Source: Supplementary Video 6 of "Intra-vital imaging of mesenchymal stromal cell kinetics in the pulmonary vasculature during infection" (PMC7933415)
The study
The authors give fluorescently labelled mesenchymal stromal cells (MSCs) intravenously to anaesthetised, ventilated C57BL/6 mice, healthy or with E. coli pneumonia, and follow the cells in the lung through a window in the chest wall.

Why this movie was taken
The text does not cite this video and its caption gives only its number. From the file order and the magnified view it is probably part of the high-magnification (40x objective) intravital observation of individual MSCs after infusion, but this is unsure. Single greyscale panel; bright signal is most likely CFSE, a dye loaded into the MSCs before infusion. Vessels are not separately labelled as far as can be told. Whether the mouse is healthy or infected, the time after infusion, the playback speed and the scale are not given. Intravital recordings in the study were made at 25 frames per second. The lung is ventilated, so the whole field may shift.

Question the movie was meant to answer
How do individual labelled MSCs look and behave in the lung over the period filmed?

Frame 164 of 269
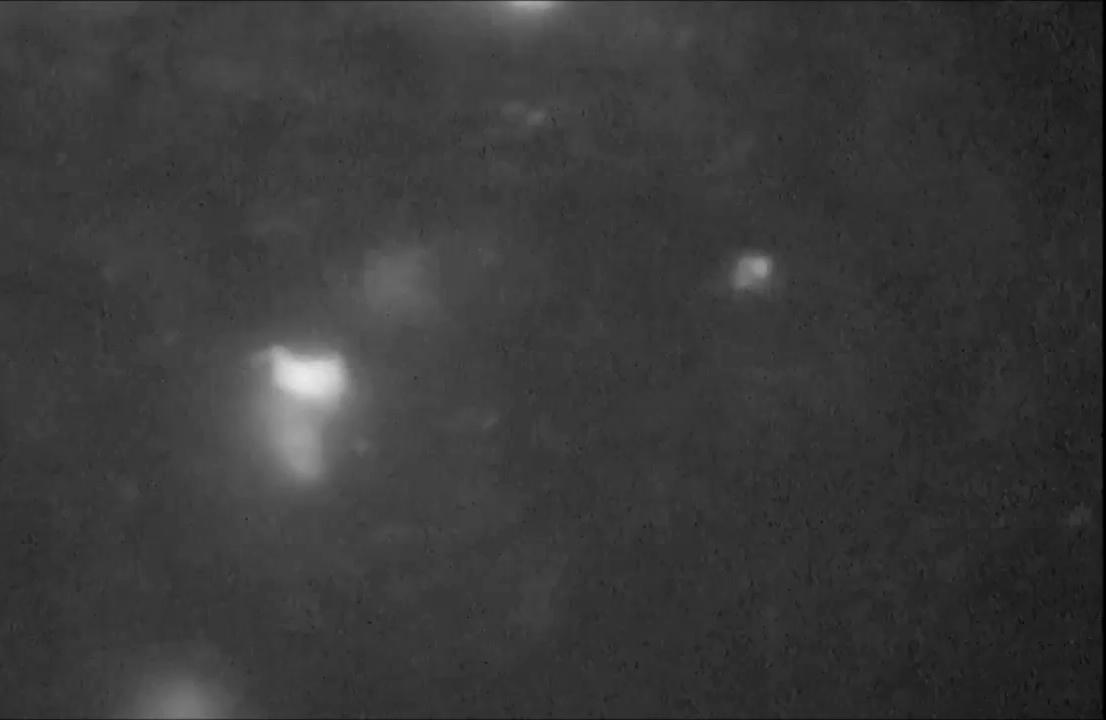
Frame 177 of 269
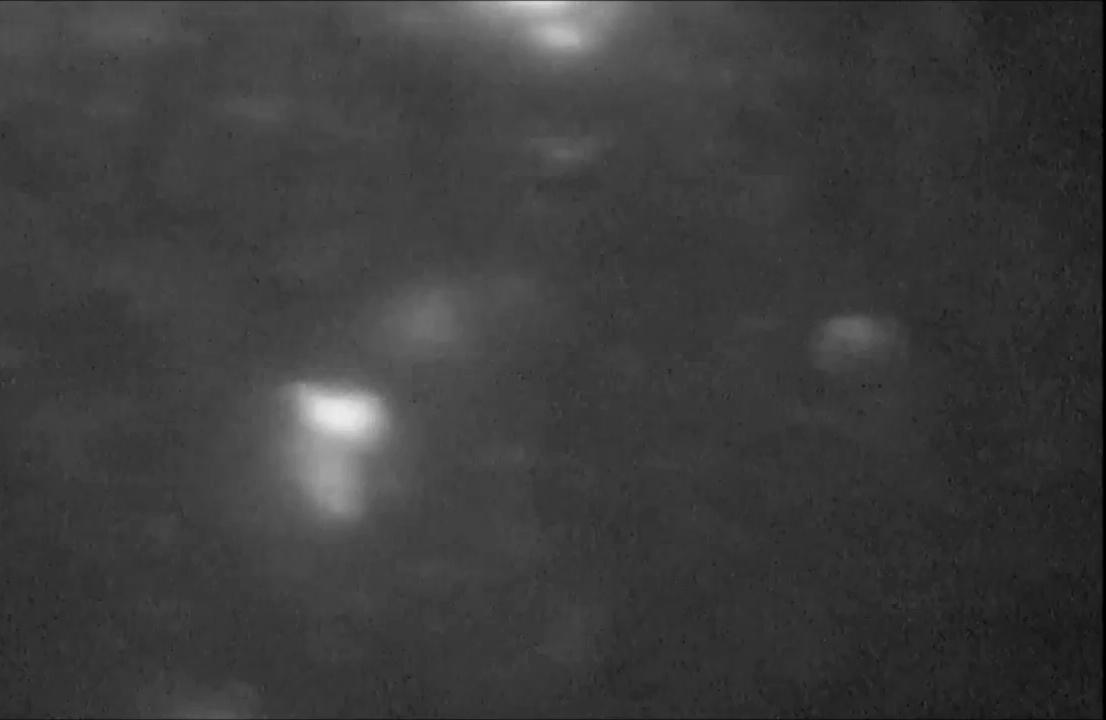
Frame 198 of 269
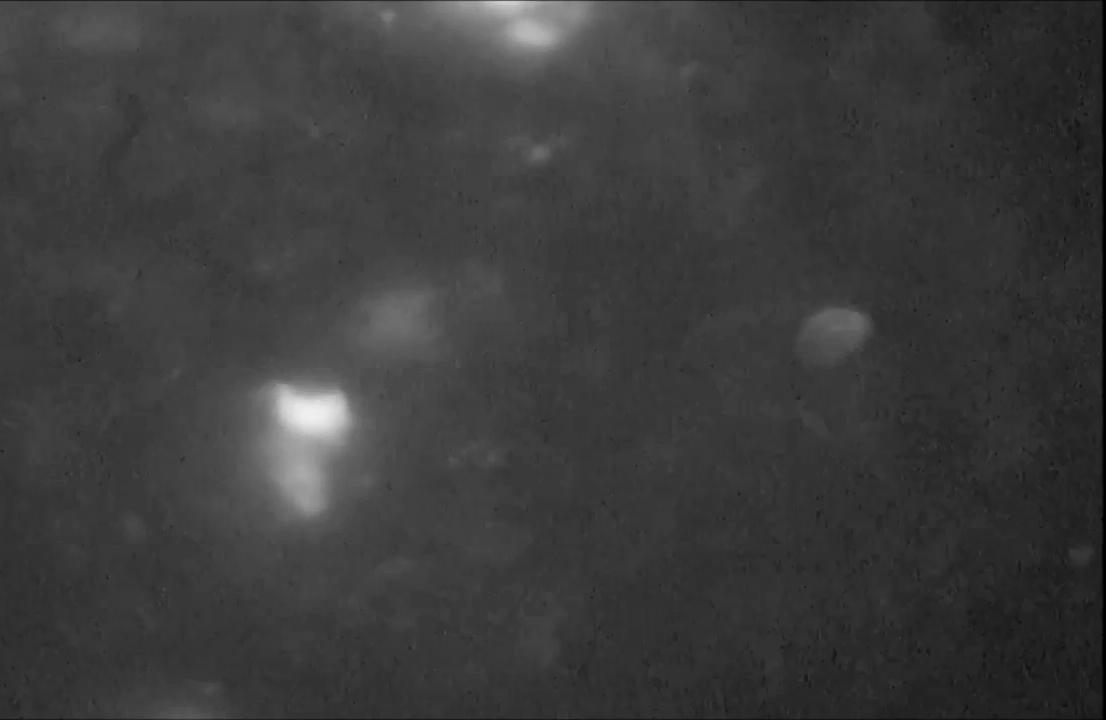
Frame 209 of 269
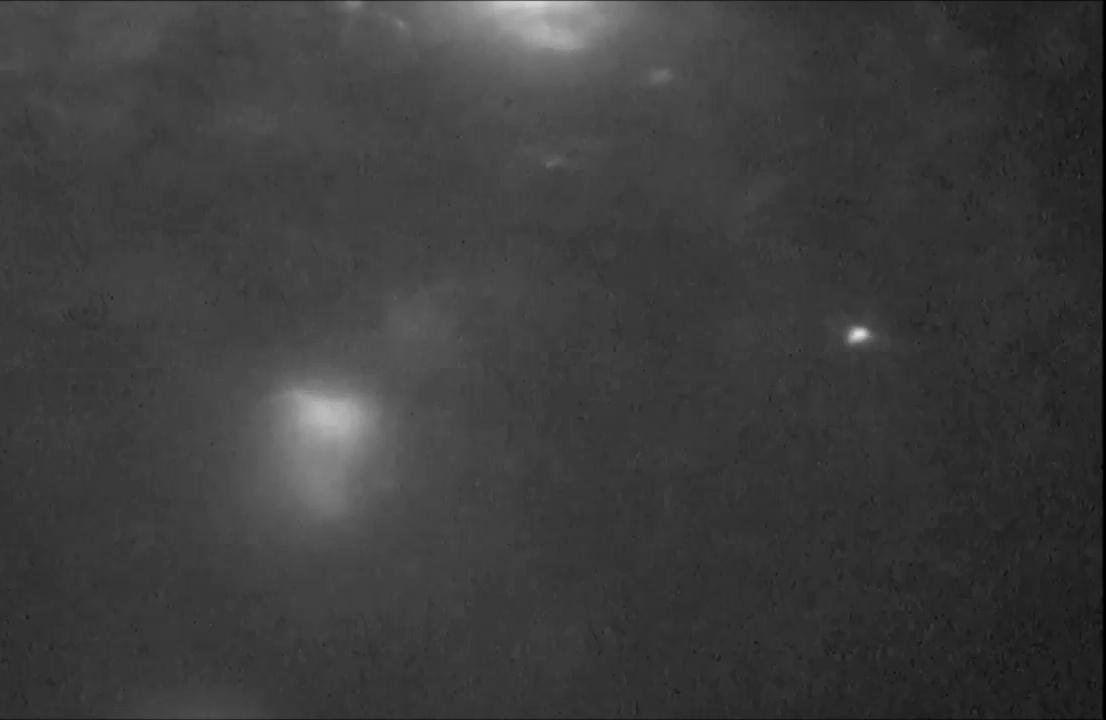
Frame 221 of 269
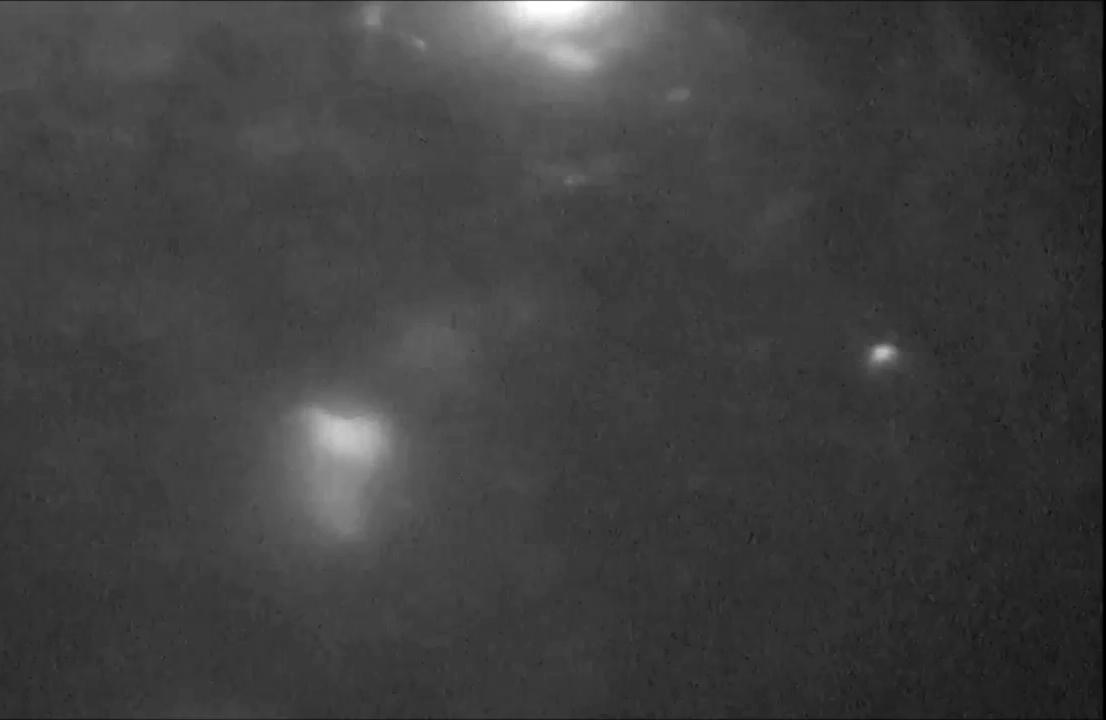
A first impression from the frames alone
The small labelled body moves by hold-and-hop, always outward, then disappears. Seen: the body keeps nearly constant spacing to the blocky MSC for over 100 frames, steps away at 161-170, creeps by 198-200, holds to about 244, jumps at 245 and is absent from 251. The net steps all point roughly the same way, away from the MSC, with no clear backward step in the sampled frames. Established: neutrophils and other deformable cells cross lung capillaries discontinuously, pausing in narrow segments. Inference: the body may pass from one capillary segment to the next under a steady pressure gradient, rather than being shaken randomly by ventilation. Its identity (fragment, small cell or host cell carrying dye) is unknown.

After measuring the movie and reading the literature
A labelled particle pauses and jumps through lung
One small dye-bright particle crosses the lung field in a run and two clear jumps separated by still periods, ending further from a trapped stem cell each time before vanishing inside the frame; this resembles the known stop-and-go passage of cells through lung capillaries, and the paper already shows three frames of the same particle.

The needed test cannot be run: this movie has no vessel label, so whether the particle travels in a capillary, and what drives it, is untested. What follows is one particle in one movie.

It moves in bursts. It appears at frame 21 beside the fainter MSC, runs about 340 px along an arch and stops by about frame 38. It then holds one position relative to the blocky MSC, radius 460.3-462.5 px, for about ten breaths. At 162-170 it jumps 93 px, rests, creeps about 20 px near 190-200, rests, jumps 61 px at 245 and moves on. From 251 it is gone, well inside the frame.

The two jumps are real: the faint MSC moved 2 px or less over the first, and it and three other spots at most about 5 px over the second. The creep is insecure, because the faint MSC also shifted 4-5 px. All three large moves, the run and two jumps, end further from the MSC. Fourteen small inward steps of 3-6 px occur within holds, with a largest retreat of 10.5 px. These match breathing error, so small backward moves are not excluded. Direction also turns by up to about 100 degrees.

The best explanation is a dye-bright fragment or small cell carried by flow and halted by obstruction. It rides with the tissue while held, so it is not on the coverslip. Three results count against the first reader's version. Three of four movement onsets fall within one frame of an inspiration, where 24% of frames lie; this leans towards ventilation helping, though four events decide nothing. The jumps, about 27 and 33 um by the printed bar, exceed a typical capillary segment. The run, 0.12-0.28 mm/s, is slower than the 1.6 mm/s plotted for MSCs in the smallest arterioles.

The paper already uses this particle. Fig. 6B matches frames 21, 22 and 250 and calls it a released micro-particle. The text says MSCs hop like neutrophils, and a supplementary caption describes a particle held and then released; that image could not be opened. Figs 3 and 4 do not show this particle. Only its timing and positions are left as new. Stop-and-go passage of neutrophils in lung capillaries is known.

A caution: nothing sharp is present where it appears before frame 21, so the movie shows it coming into view, not separating from an MSC. Plasma dextran recorded with the particle from before it appears would decide.

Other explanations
- Ventilation freeing a lodged particle, alone or with flow: about 0.4, overlapping with the best explanation. For: 3 of 4 onsets within 1 frame of inspiration. Against: hop 1 starts 3 frames before one, and many breaths pass with no move.
- Free particle in pleural or alveolar fluid, riding on the lung: about 0.2. Against: long fixed holds. Not excluded without a vessel label.
- Parallax or focus change: about 0.03 for the two hops, since four other spots stay within about 5 px over hop 2 and the faint MSC within 2 px over hop 1. About 0.3 for the creep, where the faint MSC shifted 4-5 px too.
- Active crawling by a dye-bearing host cell: about 0.05. The run and hops are too fast.
- Bleaching or bursting at 251: about 0.1. Integrated brightness was about 74,000 to frame 248, then 55,000 and 36,000 at 249-250 while it moved downward. This fits leaving the focal plane better, but a fall in signal is also what bursting would give.

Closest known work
Nearest: PMC7933415 (source, opened): the same particle in Fig. 6B, and hopping stated for whole MSCs. What is left as new: only the timing and positions of this one particle's holds and two hops.
- PMC13419584 (opened): neutrophils 'repeatedly stop, elongate and resume movement' through lung capillary segments. Same kind of stop-and-go motion. What differs: neutrophils at about 0.1 um/s, about a thousand times slower than this particle's run, in labelled inflamed lung.
- PMC7145899 (opened): review; leukocytes are mechanically hindered in alveolar capillaries. What differs: no labelled fragments.
- PMC3458305 (abstract only): infused MSCs are short-lived and stay in the lung. What differs: no particle motion.

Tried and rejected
- Drift, parallax and breathing as the cause of the two hops: rejected by fixed neighbouring spots. Not rejected for the creep.
- Duplicate frames giving false holds: rejected (holds last up to about ten breaths).
- Exit through the image edge: rejected.
- Strictly no backward motion: not shown below about 10 px.
- Automatic hop search in Videos 3-4: failed, uninformative.
- Vessel path: cannot be tested (no label).
- Absolute speed: unresolved. For frames 21-250 the figure gives 17 s, 30 fps playback 7.6 s, and the ventilator rate about 11 s.

